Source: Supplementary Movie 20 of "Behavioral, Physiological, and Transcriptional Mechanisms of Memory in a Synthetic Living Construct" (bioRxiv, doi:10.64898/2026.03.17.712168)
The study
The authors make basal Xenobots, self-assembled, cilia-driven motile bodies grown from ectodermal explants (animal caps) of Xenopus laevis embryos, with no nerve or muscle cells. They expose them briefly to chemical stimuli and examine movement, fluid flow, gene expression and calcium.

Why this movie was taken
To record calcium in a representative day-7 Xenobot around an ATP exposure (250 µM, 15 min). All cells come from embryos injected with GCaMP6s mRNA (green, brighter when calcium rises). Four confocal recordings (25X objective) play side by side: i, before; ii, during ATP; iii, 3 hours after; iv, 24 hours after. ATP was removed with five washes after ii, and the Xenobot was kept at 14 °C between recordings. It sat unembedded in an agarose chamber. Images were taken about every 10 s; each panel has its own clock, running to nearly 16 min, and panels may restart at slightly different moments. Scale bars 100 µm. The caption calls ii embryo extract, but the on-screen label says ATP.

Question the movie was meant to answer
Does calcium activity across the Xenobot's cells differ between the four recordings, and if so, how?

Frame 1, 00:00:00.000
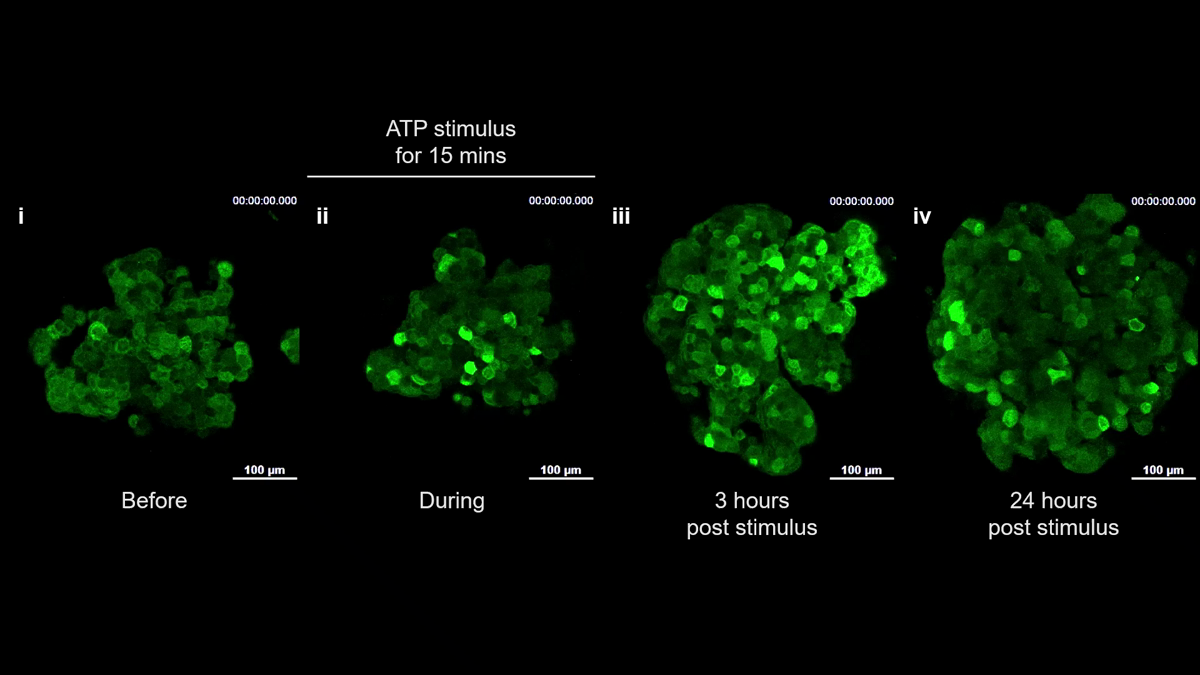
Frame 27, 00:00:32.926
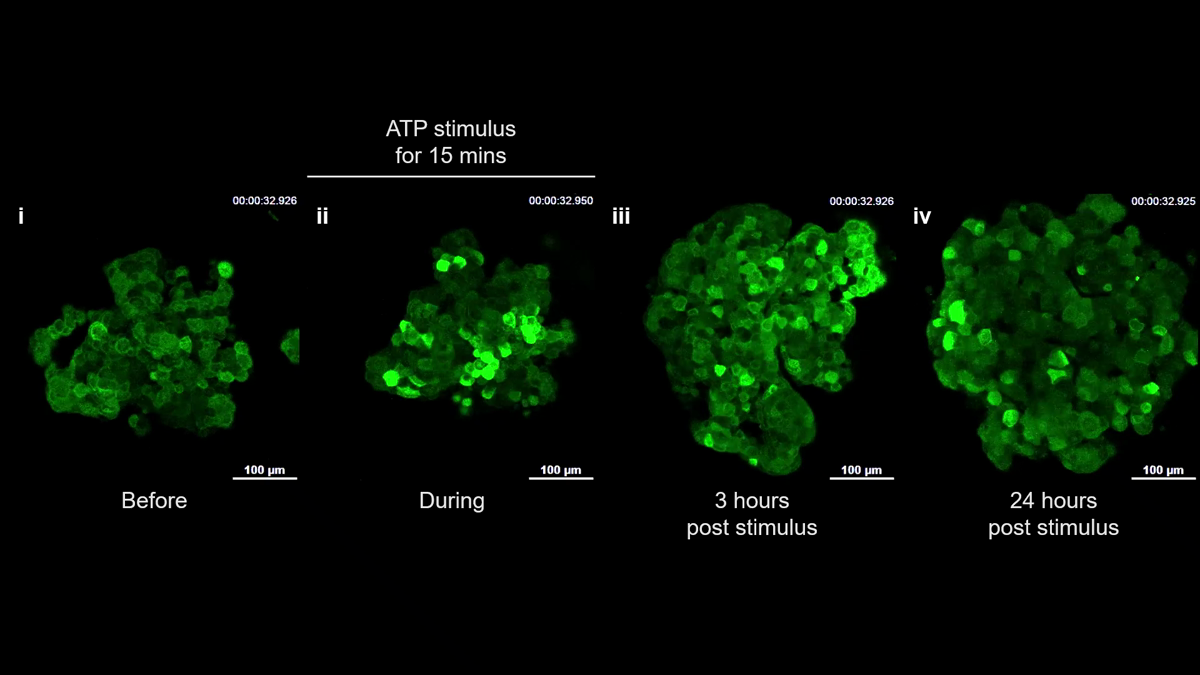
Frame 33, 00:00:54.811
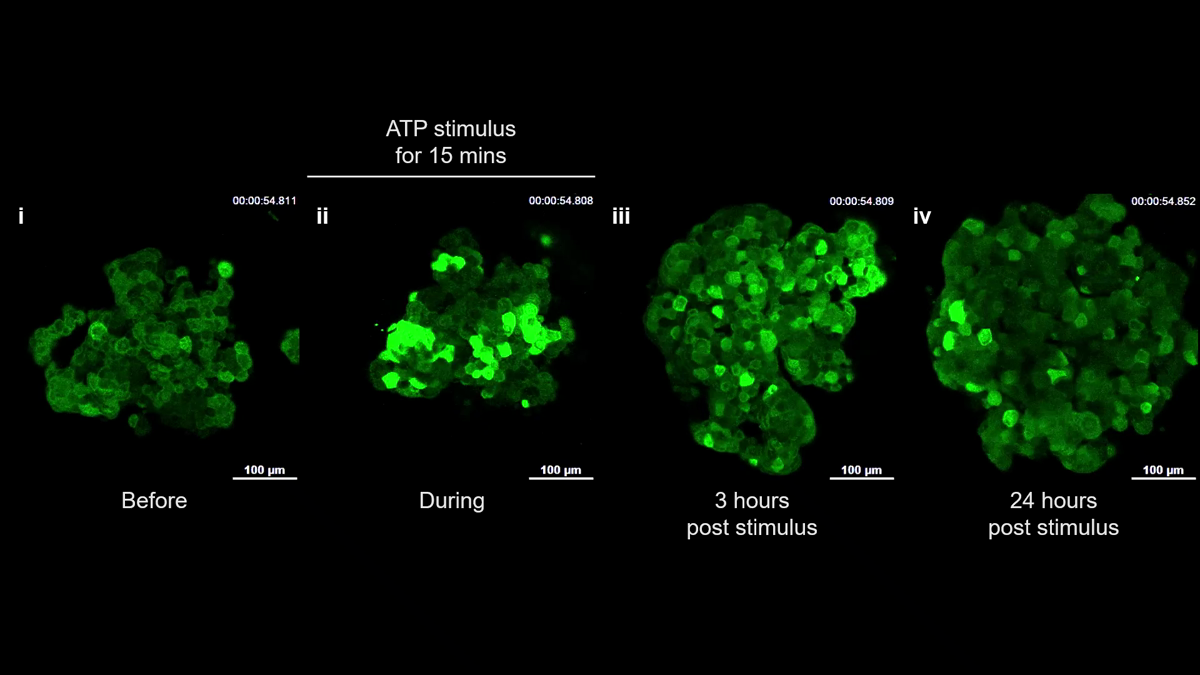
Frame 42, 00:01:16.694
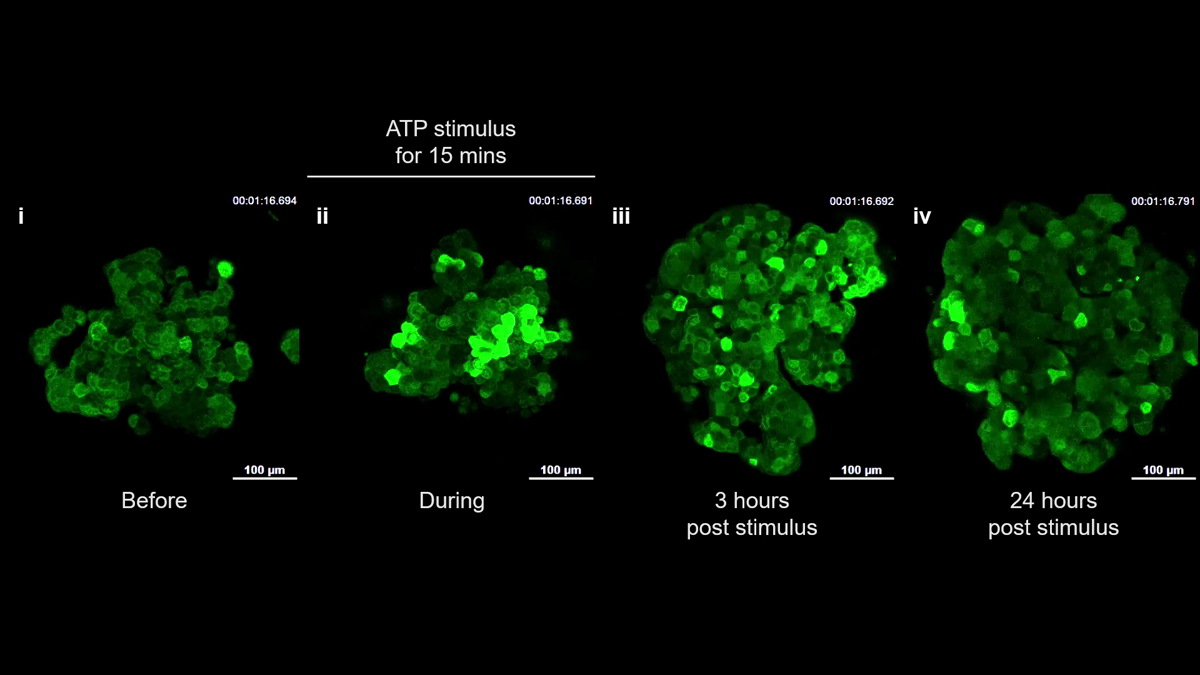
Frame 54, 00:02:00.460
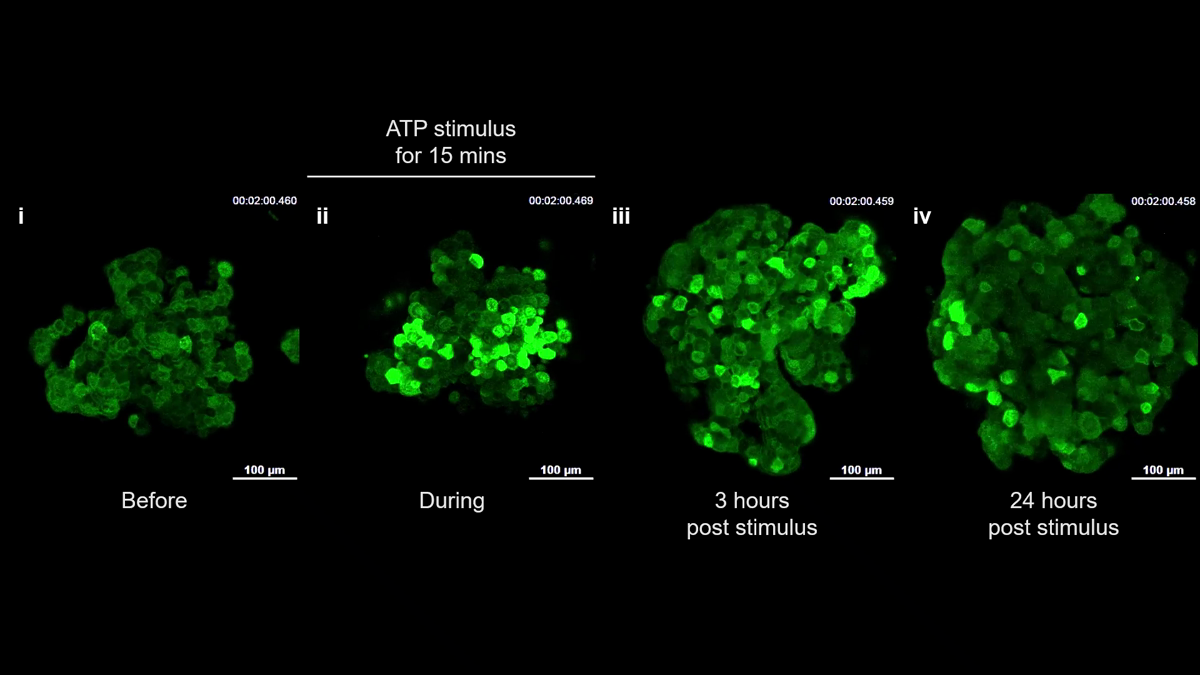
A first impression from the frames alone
After washout, frequent firing remains but neighbour coordination does not. Frames and my counts in the notes: cell-sized rises are several times more frequent per area at 3 h than before, and still about three times at 24 h. Neighbour correlation, clear during ATP, is back to its weak baseline level. At 3 h the higher frequency holds outside the bright lobe too. Inference: if real, what persists is single-cell excitability (channels, receptors, stores, transcription) rather than stronger coupling. Washing, 14 °C storage, ageing, a different optical section or reporter level could do the same in one body without a vehicle-washed control.

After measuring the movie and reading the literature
Cell-by-cell calcium flickering stays raised after ATP washout
In the one ATP-treated Xenobot shown, cell-sized spots flash calcium about seven times more often three hours after ATP and four times more often a day later, without close neighbours flashing together, which is largely what the paper itself reports, and no sham-washed control was available to show that ATP is the cause.

Three tests that would show ATP to be the cause are missing from the movies: vehicle-washed Xenobots, the same cells followed through washout, and any test of mechanism. What follows is a description of one body.

Its cells flash calcium rarely before ATP, together soon after ATP is added, and often but mostly independently at 3 and 24 hours. Rates of cell-sized rises per position per hour were 2.35 before (152 positions), 21.5 during (148), 16.4 at 3 h (292) and 9.2 at 24 h (365). Bootstrap intervals do not overlap between before, 3 h and 24 h, and 99% of test events added to the quiet baseline were recovered. Bright lobe, resting brightness and motion do not account for it. Between positions 31-40 µm apart, fast activity was correlated during ATP (0.43) and not before or after (0.02, 0.01, 0.02); coincidences at similar distances agree.

Some measurements cut the other way. Downward deflections are as common as upward ones except before, so not every event is a discrete spike. At 24 h slow changes are shared across the body (correlation about 0.14 at all distances) and distant coincidence is slightly above chance.

The result is in the paper, which says fluctuations rose at three hours and stayed above baseline at 24. Read from Fig. 6H, variance exceeds baseline in 4 of 4 ATP bodies at 3 h, one barely, and in 3 of 4 at 24 h; correlation falls in 4 of 4. My version of that correlation in this movie rose at 3 h instead, and was flat once slow trends were removed, so I cannot confirm or replace the paper's reading of lost cohesion.

Recordings i and ii are one optical section; iii and iv do not register to it, and the sectioned area doubles. One of four untreated Xenobots, picked by the authors as extremes, fires at 16.9 per hour. The single extract-treated body fell from 1.4 to 0.6 at 3 h, which speaks against a handling effect then, but rose to 2.8 at 24 h.

In the second half of the ATP recording, 105 of 143 matched positions fired more than before, 3 less (17.9 against 2.2 per hour; on grey levels only 23.4 against 8.9), with correlation at 31-40 µm down to 0.06. Independent firing is thus present before washing. That may be the acute response; its persistence to 3 h is inferred.

Raised single-cell activity is supported as a description. Whether ATP caused it, and through channels, stores or transcription, is untested.

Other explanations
1. Different cells or optical section at 3 and 24 h: sectioned area grows 6.3, 10.2, 12.7 x10^4 µm2 and iii, iv do not register to earlier panels (0.37, 0.18). Not excluded; about 25%. 2. Baseline wandering: 1 of 4 untreated bodies runs at 16.9 per hour and Fig. 5E shows a wide spread; no untreated body was recorded twice in the movies opened. About 15%. 3. Washing, 14 °C storage, ageing: the one extract body fell at 3 h, and Fig. 6D (N=5) shows no rise at 3 h, so less likely at 3 h (about 10%); at 24 h open (about 30%), since the extract body doubled. 4. Reporter level or display scaling: relative units, brightness bins and injected events speak against; below 5%. 5. Motion, compression or noise: below 5%, though equal downward deflections leave some of the small events undefined. 6. Residual ATP, self-released nucleotides, or damage from calcium load: these would be ways for ATP to act, none tested.

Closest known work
Nearest: the source preprint 10.64898/2026.03.17.712168 (opened in large part): the same result in four bodies, as variance and cross-correlation. Left as new: counts per cell-sized position with distance-resolved coordination in one body, and the independent activity already present in the last half of exposure. PMC11942550 (passages opened): stochastic calcium bursts in single Xenopus multiciliated cells; unstimulated. PMC12274442 (passages opened): PLC-dependent calcium transients in emerging Xenopus multiciliated cells; no ATP after-effect in the passages. PMC12516192 (passages opened): Xenopus ectoderm responds to ATP through P2Y2; transient contraction. PMC3187810 (passages opened): ATP modulates spontaneous calcium activity in bladder myofibroblasts; nothing hours after washout in the passages. PMC6834637 (search summary only).

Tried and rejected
Motion and drift as cause; resting brightness or bright lobe; missed events in the quiet baseline; fast neighbour coupling falling below baseline. Failed: following the same cells from i to iii and iv. Movie 18 panel i has frame-wide changes, so its correlation was not used; its panel vi correlation was undefined; panels i-iii of that movie needed an approximate black-level subtraction. The local-motion script failed once and was rerun.

